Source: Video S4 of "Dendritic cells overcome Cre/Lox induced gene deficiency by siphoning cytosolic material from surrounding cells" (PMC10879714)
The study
The authors ask whether dendritic cells (DCs) obtain cytosolic material such as RNA and protein from surrounding cells, and by what route, using mouse tissues and co-cultures of cell lines.

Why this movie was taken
It is one of several live confocal time-lapses of DCs mixed with donor cells. Green cells are MutuDC1, a GFP-expressing mouse DC line. Blue cells are donor cells labelled with CellTrace Violet (CTV), a protein dye; the text indicates COCA mouse keratinocytes. Magenta is probably SYTO62, a far-red nucleic acid dye used to label donor cells; the colour key is not stated. Grey appears to be transmitted light. Single panel. Live cultures were kept at 37°C and 5% CO2. 26 frames; frame interval, total duration and scale are not given.

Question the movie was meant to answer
What kinds of physical interaction, if any, occur between the green DCs and the blue donor cells, and how do cell shapes and the dye signals behave over time?

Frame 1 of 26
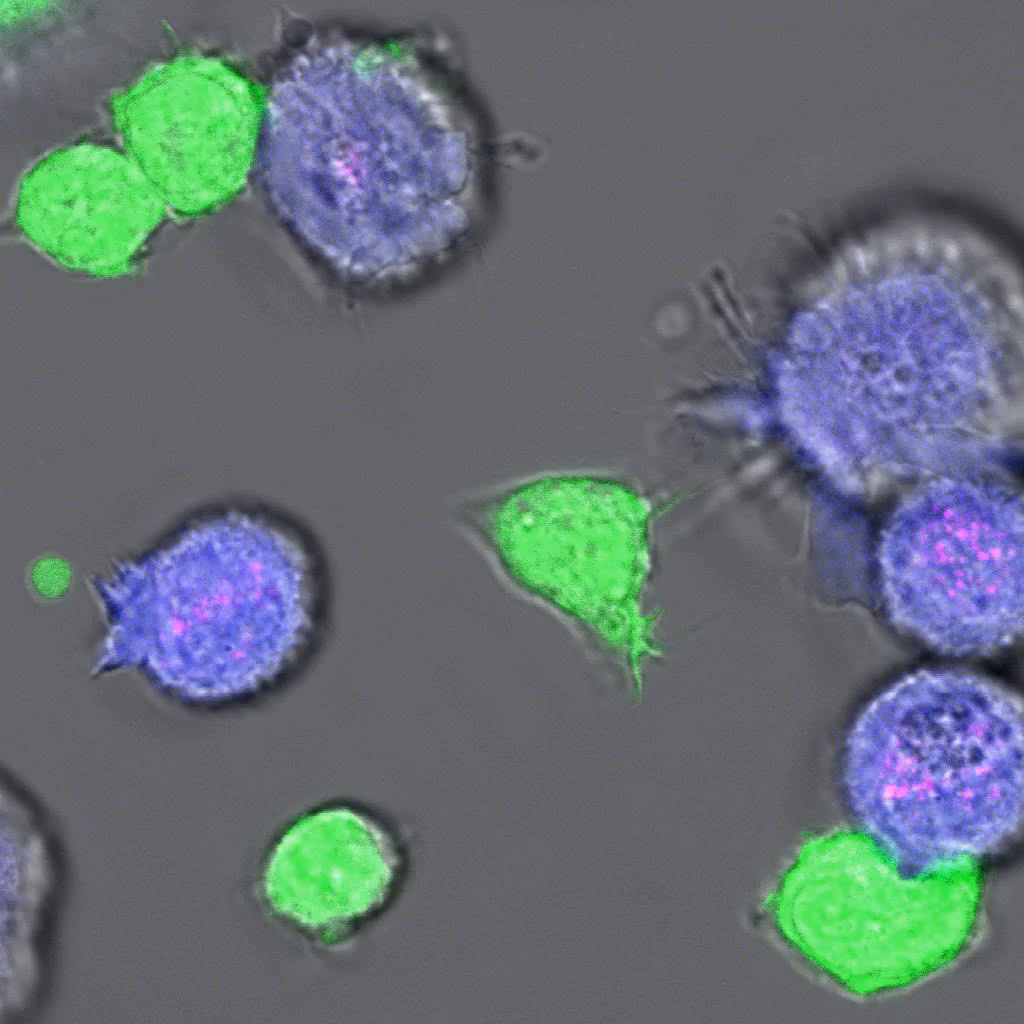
Two cell types share this dish: MutuDC1 dendritic cells filled with cytosolic GFP, and larger donor cells, probably COCA keratinocytes, whose proteins carry CTV. Dendritic cells sample their surroundings with actin-driven protrusions and take up material by endocytosis, engulfing debris, or, in other systems, nibbling pieces from live cells or exchanging it through thin membrane bridges. Langerhans cells, the epidermal relatives, acquire keratinocyte mRNA, and 0.4 µm filters block this, so contact may matter (PMC9647004). The experiment asks whether cytosol passes from donor to dendritic cell, and by which kind of contact.

Contacts already exist. A free, polarised dendritic cell extends spiky filopodia from one corner and a fine strand toward the large keratinocyte from another; GFP fills about the near third of that strand, so at least this part is a dendritic cell protrusion. A second dendritic cell is indented around a short CTV-filled protrusion from a keratinocyte, with both labels overlapping at the junction; this could be a donor process pushing in, a dendritic cell cupping it, or overlap in depth. A third, paired with a neighbour, abuts a keratinocyte that bears a small GFP patch on its edge, perhaps dendritic cell membrane or a fragment. Another dendritic cell is rounded, and one isolated keratinocyte extends a spiked, CTV-filled lamella toward a small GFP-containing sphere, probably a bleb or fragment. The probable SYTO62 signal sits in donor puncta, possibly RNA-rich or endolysosomal compartments, and no clear transfer into dendritic cells is evident yet.

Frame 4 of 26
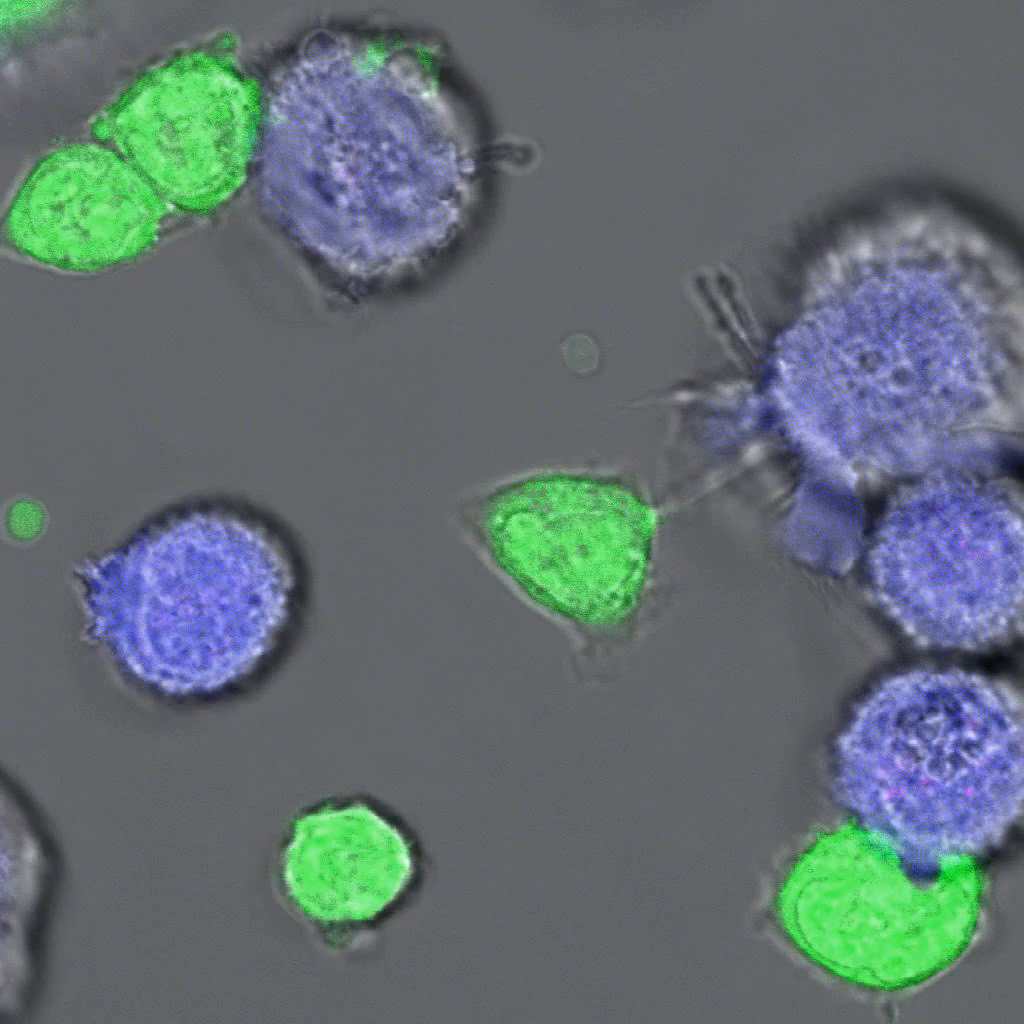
The free dendritic cell pulls in its protrusions, probably as actin filopodia disassemble and the cortex contracts. The GFP-filled spikes are gone by frame 2, leaving only a faint, GFP-poor fringe. At the opposite corner, GFP occupies the near part of the strand to the large keratinocyte through frame 3 and then withdraws almost to the cell body in frame 4. The strand itself remains in place, so cytoplasm can drain from a protrusion whose membrane tether, filopodial core or retraction fibre stays behind. GFP never reaches the keratinocyte, so an open cytosolic bridge is not shown.

At the indented dendritic cell, the CTV-filled knob pushes deeper, looks rounder and is more sharply seated, making a chance overlap less likely. It stays joined to the keratinocyte, with no CTV piece detached inside the dendritic cell. The GFP patch on the paired keratinocyte has spread along its edge.

The isolated keratinocyte shortens its spikes while the GFP sphere drifts off, so their earlier alignment was probably coincidental. The probable SYTO62 puncta lose about four fifths of their brightness in all donors by frame 4 without appearing in dendritic cells, which suggests bleaching rather than transfer.

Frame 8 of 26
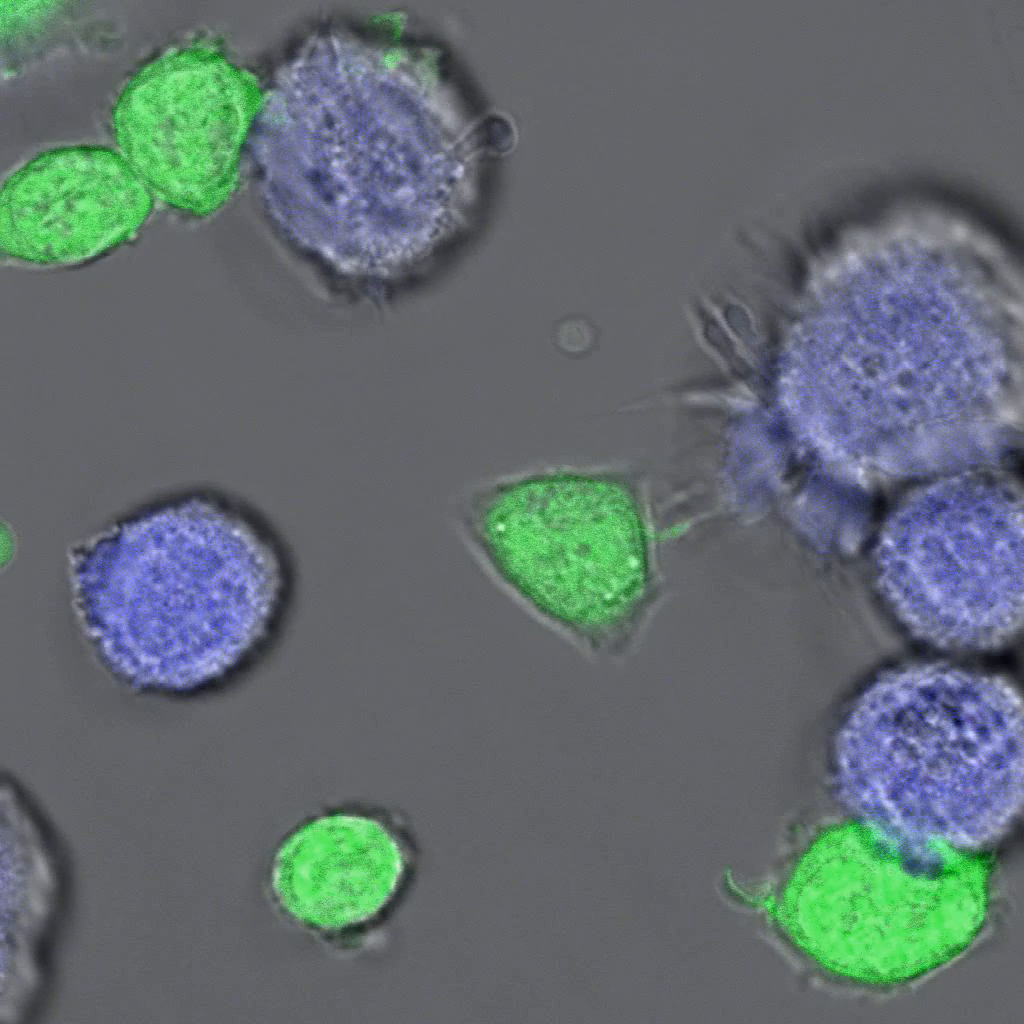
The free dendritic cell sends cytoplasm back into its link with the large keratinocyte. GFP returns faintly along the near half of the strand in frames 5 and 6, thins in frame 7, and by frame 8 fills a narrow, brighter process. The return along the same path supports an actin-driven dendritic cell protrusion that refills, rather than a donor process. GFP stops short of the keratinocyte, and no CTV comes back along the strand, so a continuous cytosolic bridge remains unproven. The keratinocyte meanwhile pushes a CTV-filled lobe toward the strand's far end, so both cells are active across the gap.

At the indented dendritic cell, the rounded knob widens and then turns ragged, and its border with the GFP blurs. The dendritic cell may be squeezing or nibbling it, or the knob may be collapsing or tilting out of focus; no CTV piece is seen deeper inside. The same dendritic cell throws out a curled GFP-filled process on its opposite side by frame 8.

The paired keratinocyte carries a rounded bleb on a clear stalk, on the side away from its dendritic cell. The isolated keratinocyte folds its spiked lamella back into its body. The probable SYTO62 puncta are no longer detectable in the donors by frame 7 and never appear in dendritic cells.

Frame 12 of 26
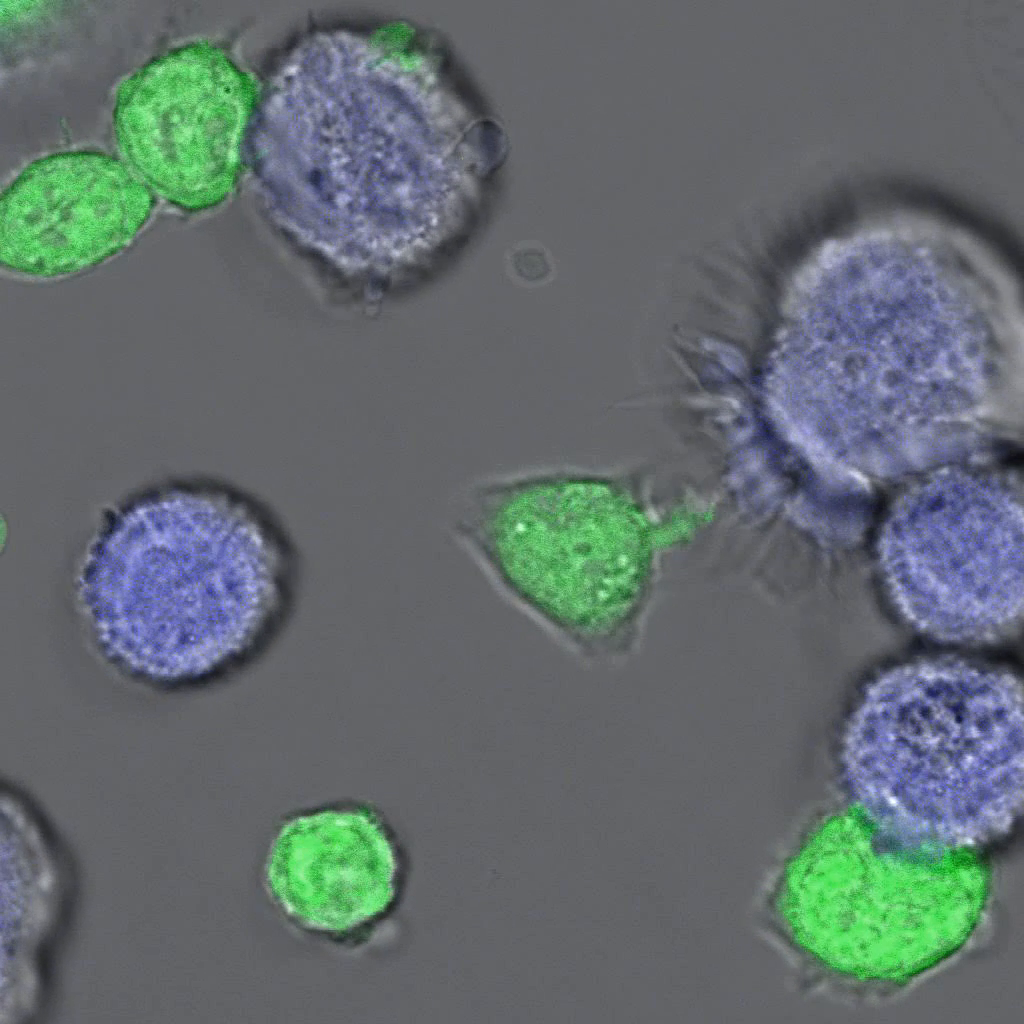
The free dendritic cell is probing the large keratinocyte in cycles rather than holding a stable bridge. Its GFP-filled process nearly spans the gap in frame 9, shrinks to a stub in frame 10, then regrows by frame 12 as a thicker, ragged arm ending close to the keratinocyte's fringe. This fits repeated actin assembly and withdrawal; the wider arm probably combines branched actin with cytoplasmic flow. Neither GFP nor CTV visibly crosses the gap, so the evidence favours touch or near-touch over cytosolic continuity. The keratinocyte is active too: its leaf-like processes gain CTV while its body dims, through cytoplasm entering or by tilting into focus.

The paired dendritic cell hollows where it faces its keratinocyte in frame 10 and fills out again by frame 12, while tiny GFP-bearing tips overlap the keratinocyte's rim. The broad junction is therefore also reversible.

At the indented dendritic cell, the curled process retracts by frame 10, while the knob flattens into a paler band along the junction. That weakens the nibbling idea, as no detached CTV piece appears inside; withdrawal is likelier, though a small uptake could be missed. The GFP patch on the paired keratinocyte gathers into a compact clump, and the isolated keratinocyte is nearly fully rounded.

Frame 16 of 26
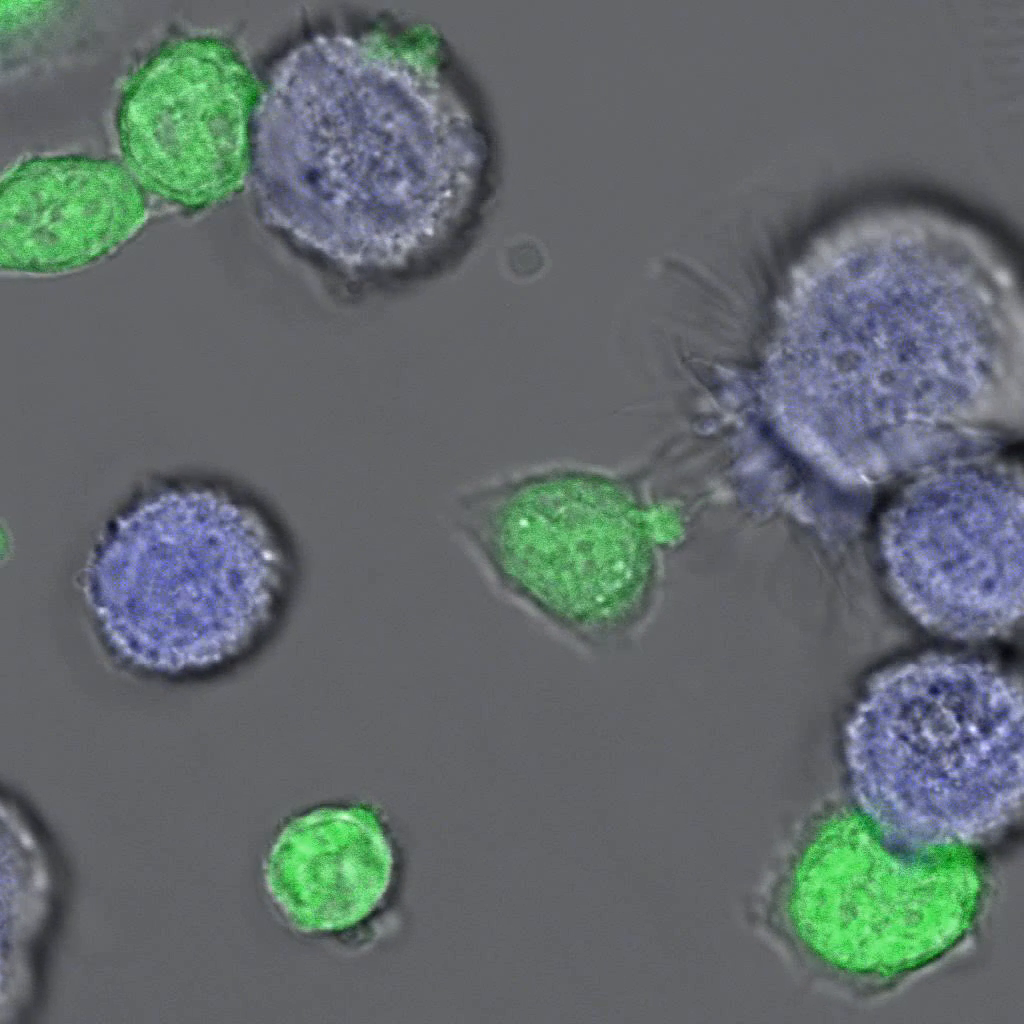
The free dendritic cell repeats its probing cycle: its GFP-filled arm shortens in frame 13, turns thin and dim in frame 14, refills in frame 15 and ends as a short, rounded bulb. Thin strands with no visible GFP still link that tip region to the keratinocyte's fringe. Their persistence while the arm empties suggests fine filopodia or tethers that cytoplasm enters only near the base, probably under changing cortical tension. Neither label visibly crosses.

At the indented dendritic cell, the keratinocyte pushes in again: two small CTV-bearing knobs appear in frame 13, one dominates in frame 14, and they merge into a smooth wedge by frame 16. So the contact keeps remodelling after the first knob withdrew, though which cell drives it is unclear. No CTV piece breaks free inside.

The paired keratinocyte draws its stalked bleb in against its surface from frame 13, where it persists as a broad, CTV-containing dome. The stalk has shortened and widened, but the bleb is not reabsorbed; actomyosin contraction or a widening neck could do this. Its GFP patch remains attached. The rounded dendritic cell, touching no donor, bulges a GFP-filled corner outward in frames 13 to 16, so protrusion does not need a contact.

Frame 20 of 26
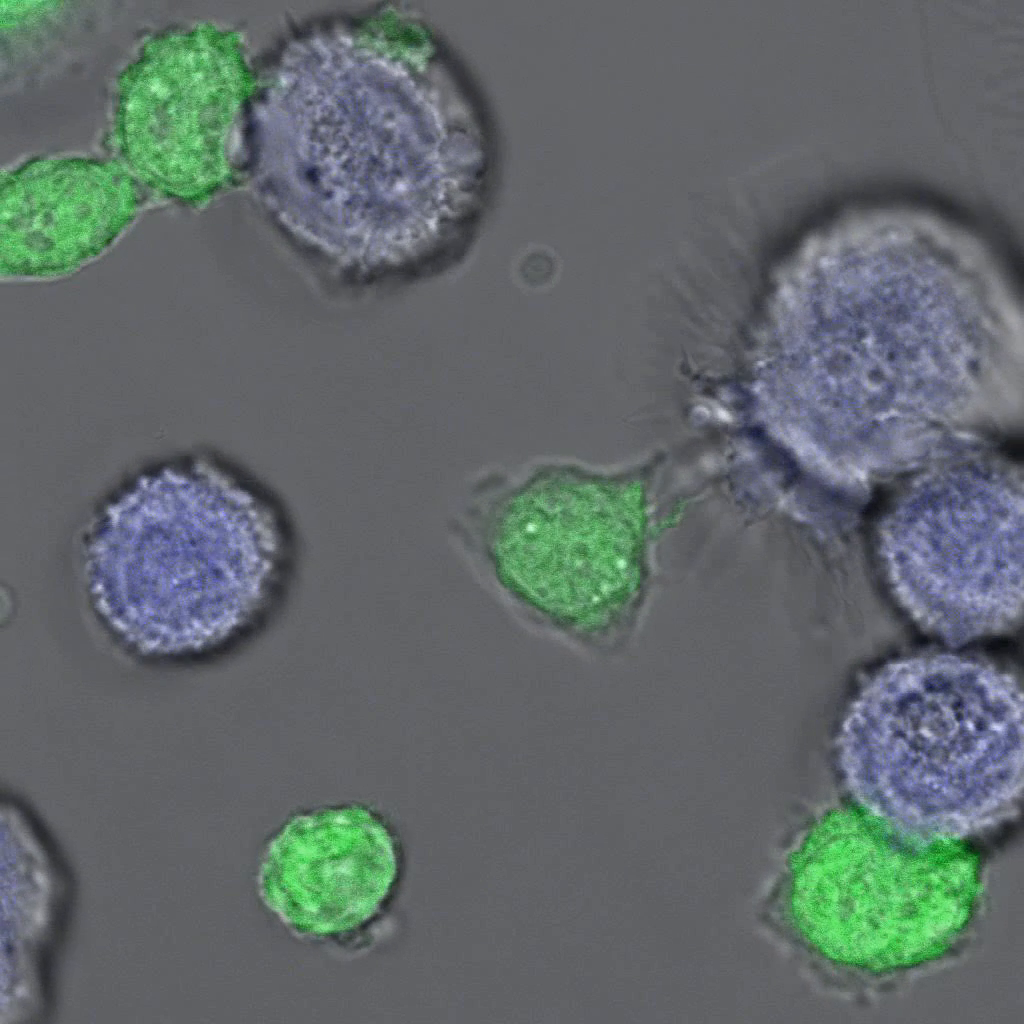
The free dendritic cell completes another probing cycle. Its GFP-filled bulb shrinks to a stub in frame 17 and is almost gone by frame 18, then a thin, kinked GFP process reaches out by frame 20. The new process is far narrower than the earlier arm, probably an actin bundle with little cytoplasm. A neighbouring corner of the cell is also drawn out toward the GFP-poor strands, which fits adhesion under tension, though local protrusion could do the same. Neither label visibly crosses.

The keratinocyte's CTV wedge in the indented dendritic cell recedes to a shallow, pale band, leaving no visible CTV piece behind. This second push and withdrawal favours reversible contact over engulfment, although CTV in the donors has by now lost well over half its starting brightness, so a small piece would be hard to see.

The paired dendritic cell hollows again where it faces its keratinocyte from frame 18 and roughens its edge. A pale pocket or bleb lies in the hollow by frame 20, so the junction is partly peeling apart or being pushed in. The keratinocyte's GFP patch stays attached and dims only a little more than the dendritic cell beside it, so bleaching explains much of the loss.

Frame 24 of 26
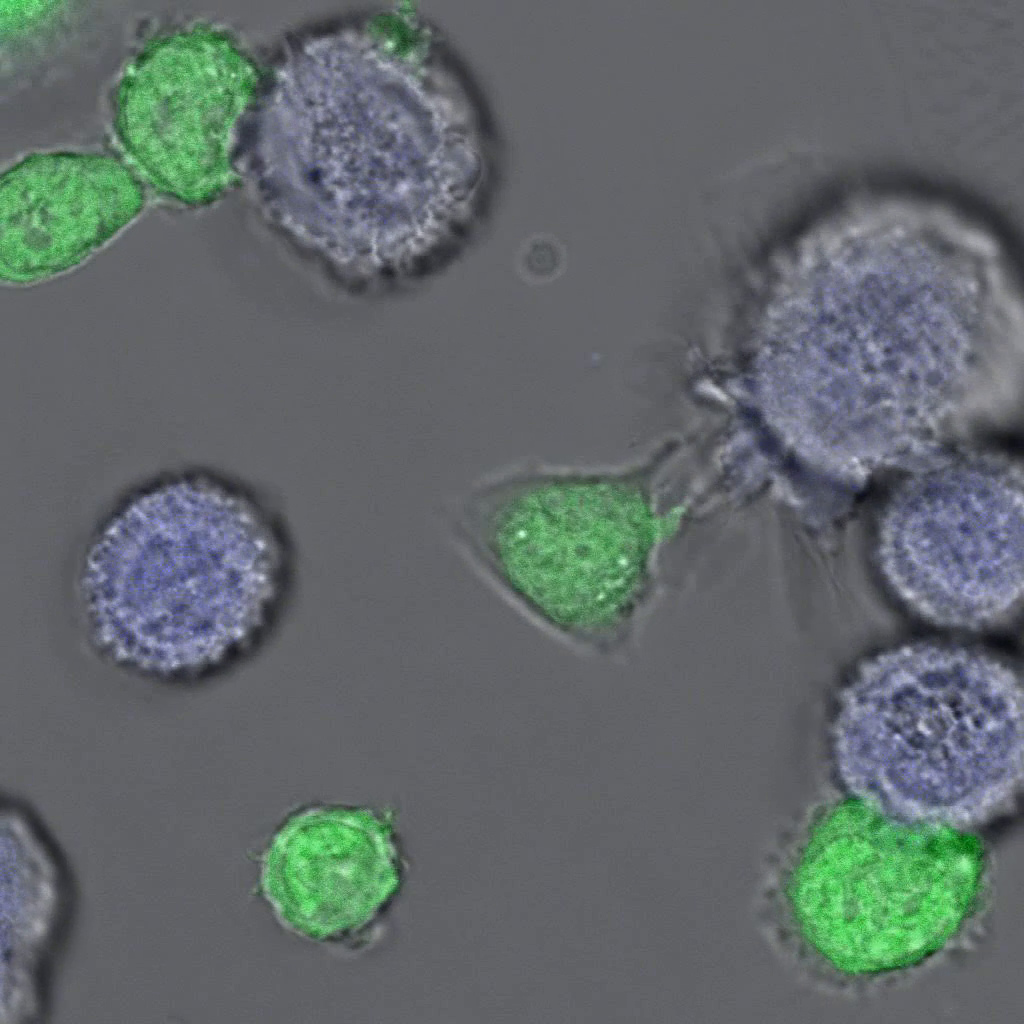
The free dendritic cell renews its reach toward the large keratinocyte and then settles. Its thin, kinked process is a stub in frame 21, peaks in length and GFP content in frame 22, and shortens to a broad-based wedge by frame 24, so cytoplasm probably flows in and partly drains back. The GFP-poor strands beside it still reach the keratinocyte's fringe. On the opposite side, the dendritic cell keeps a smooth, pale margin, probably a lamella too thin to hold much GFP. So strands that look empty could likewise be thin dendritic cell processes; lack of GFP does not assign them to either cell. Neither label visibly crosses.

The paired dendritic cell reaches actively too. From the upper lip of its hollow, a GFP-filled finger extends onto the keratinocyte's shoulder in frames 21 to 23 and is withdrawn by frame 24. The hollow itself stays, with dark, GFP-free space or donor rim and small pale pockets in it, so the two cells are probing at the edge of the junction while its middle is not clearly sealed.

The rounded dendritic cell adds short spikes, including a GFP-filled one, to the corner it pushed out earlier. The GFP patch condenses again and stays attached. The indented dendritic cell holds its broad junction with no detached CTV inside.

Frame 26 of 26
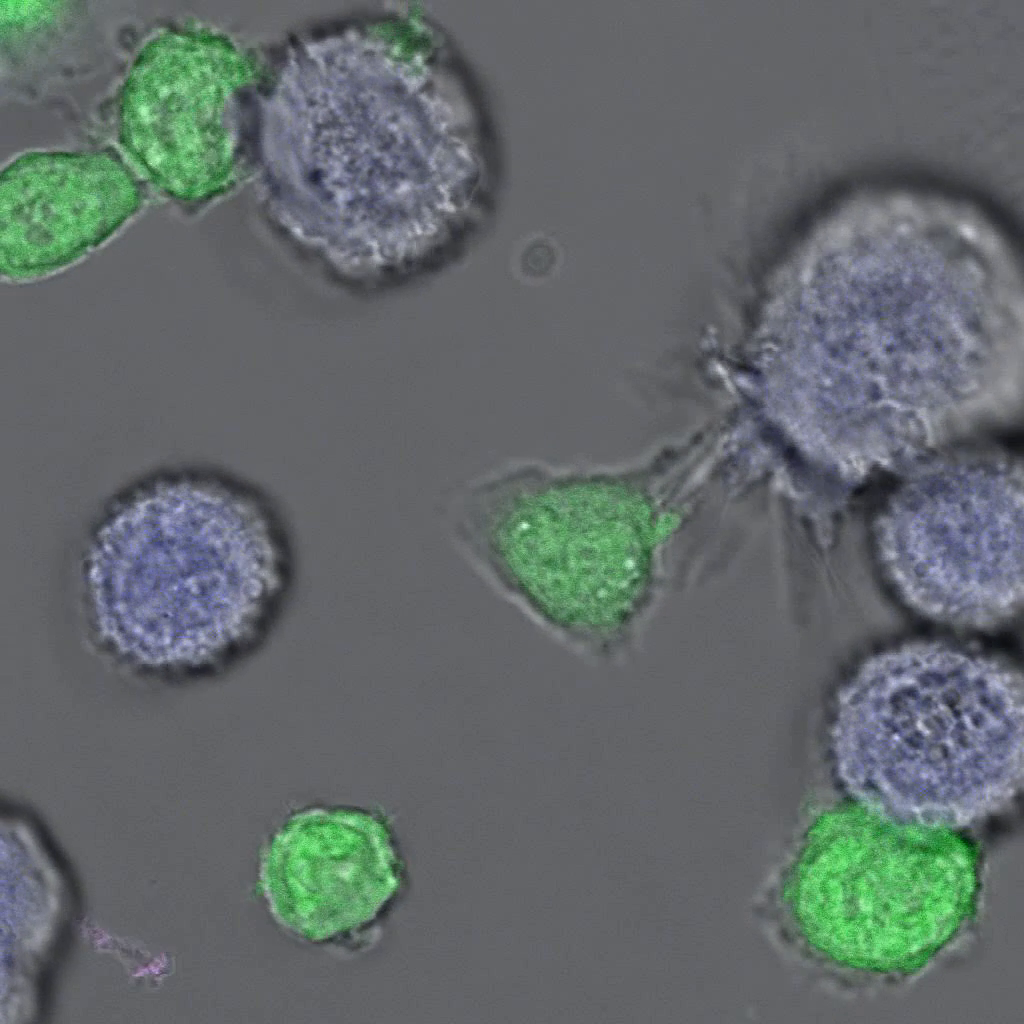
The free dendritic cell ends the movie holding a short process: its GFP-filled wedge keeps nearly the same reach in frame 25 and is only slightly shorter and rounder in frame 26, a pause or the start of another withdrawal. The GFP-poor strands beside it look straighter and still reach the keratinocyte's fringe, consistent with adhesive tethers under tension. Neither label visibly crosses.

The paired dendritic cell keeps its hollow, which a pale bulge or fluid pocket occupies by frame 26, so this junction is still opening or being pushed in rather than closing into a tight contact. The rounded dendritic cell has pulled its longest spike back, while the indented one keeps its broad junction without a CTV piece inside.

A ragged fragment carrying the probable SYTO62 signal drifts in from frame 25 and lies beside a keratinocyte in frame 26, perhaps nucleic acid-rich debris from a dead cell. The dye therefore remains detectable, and its presence in newly arrived material fits bleaching in the imaged donors. No dendritic cell touches it. Across the movie, contacts are repeated and reversible; transfer is not shown, though small or dim uptake could be missed.

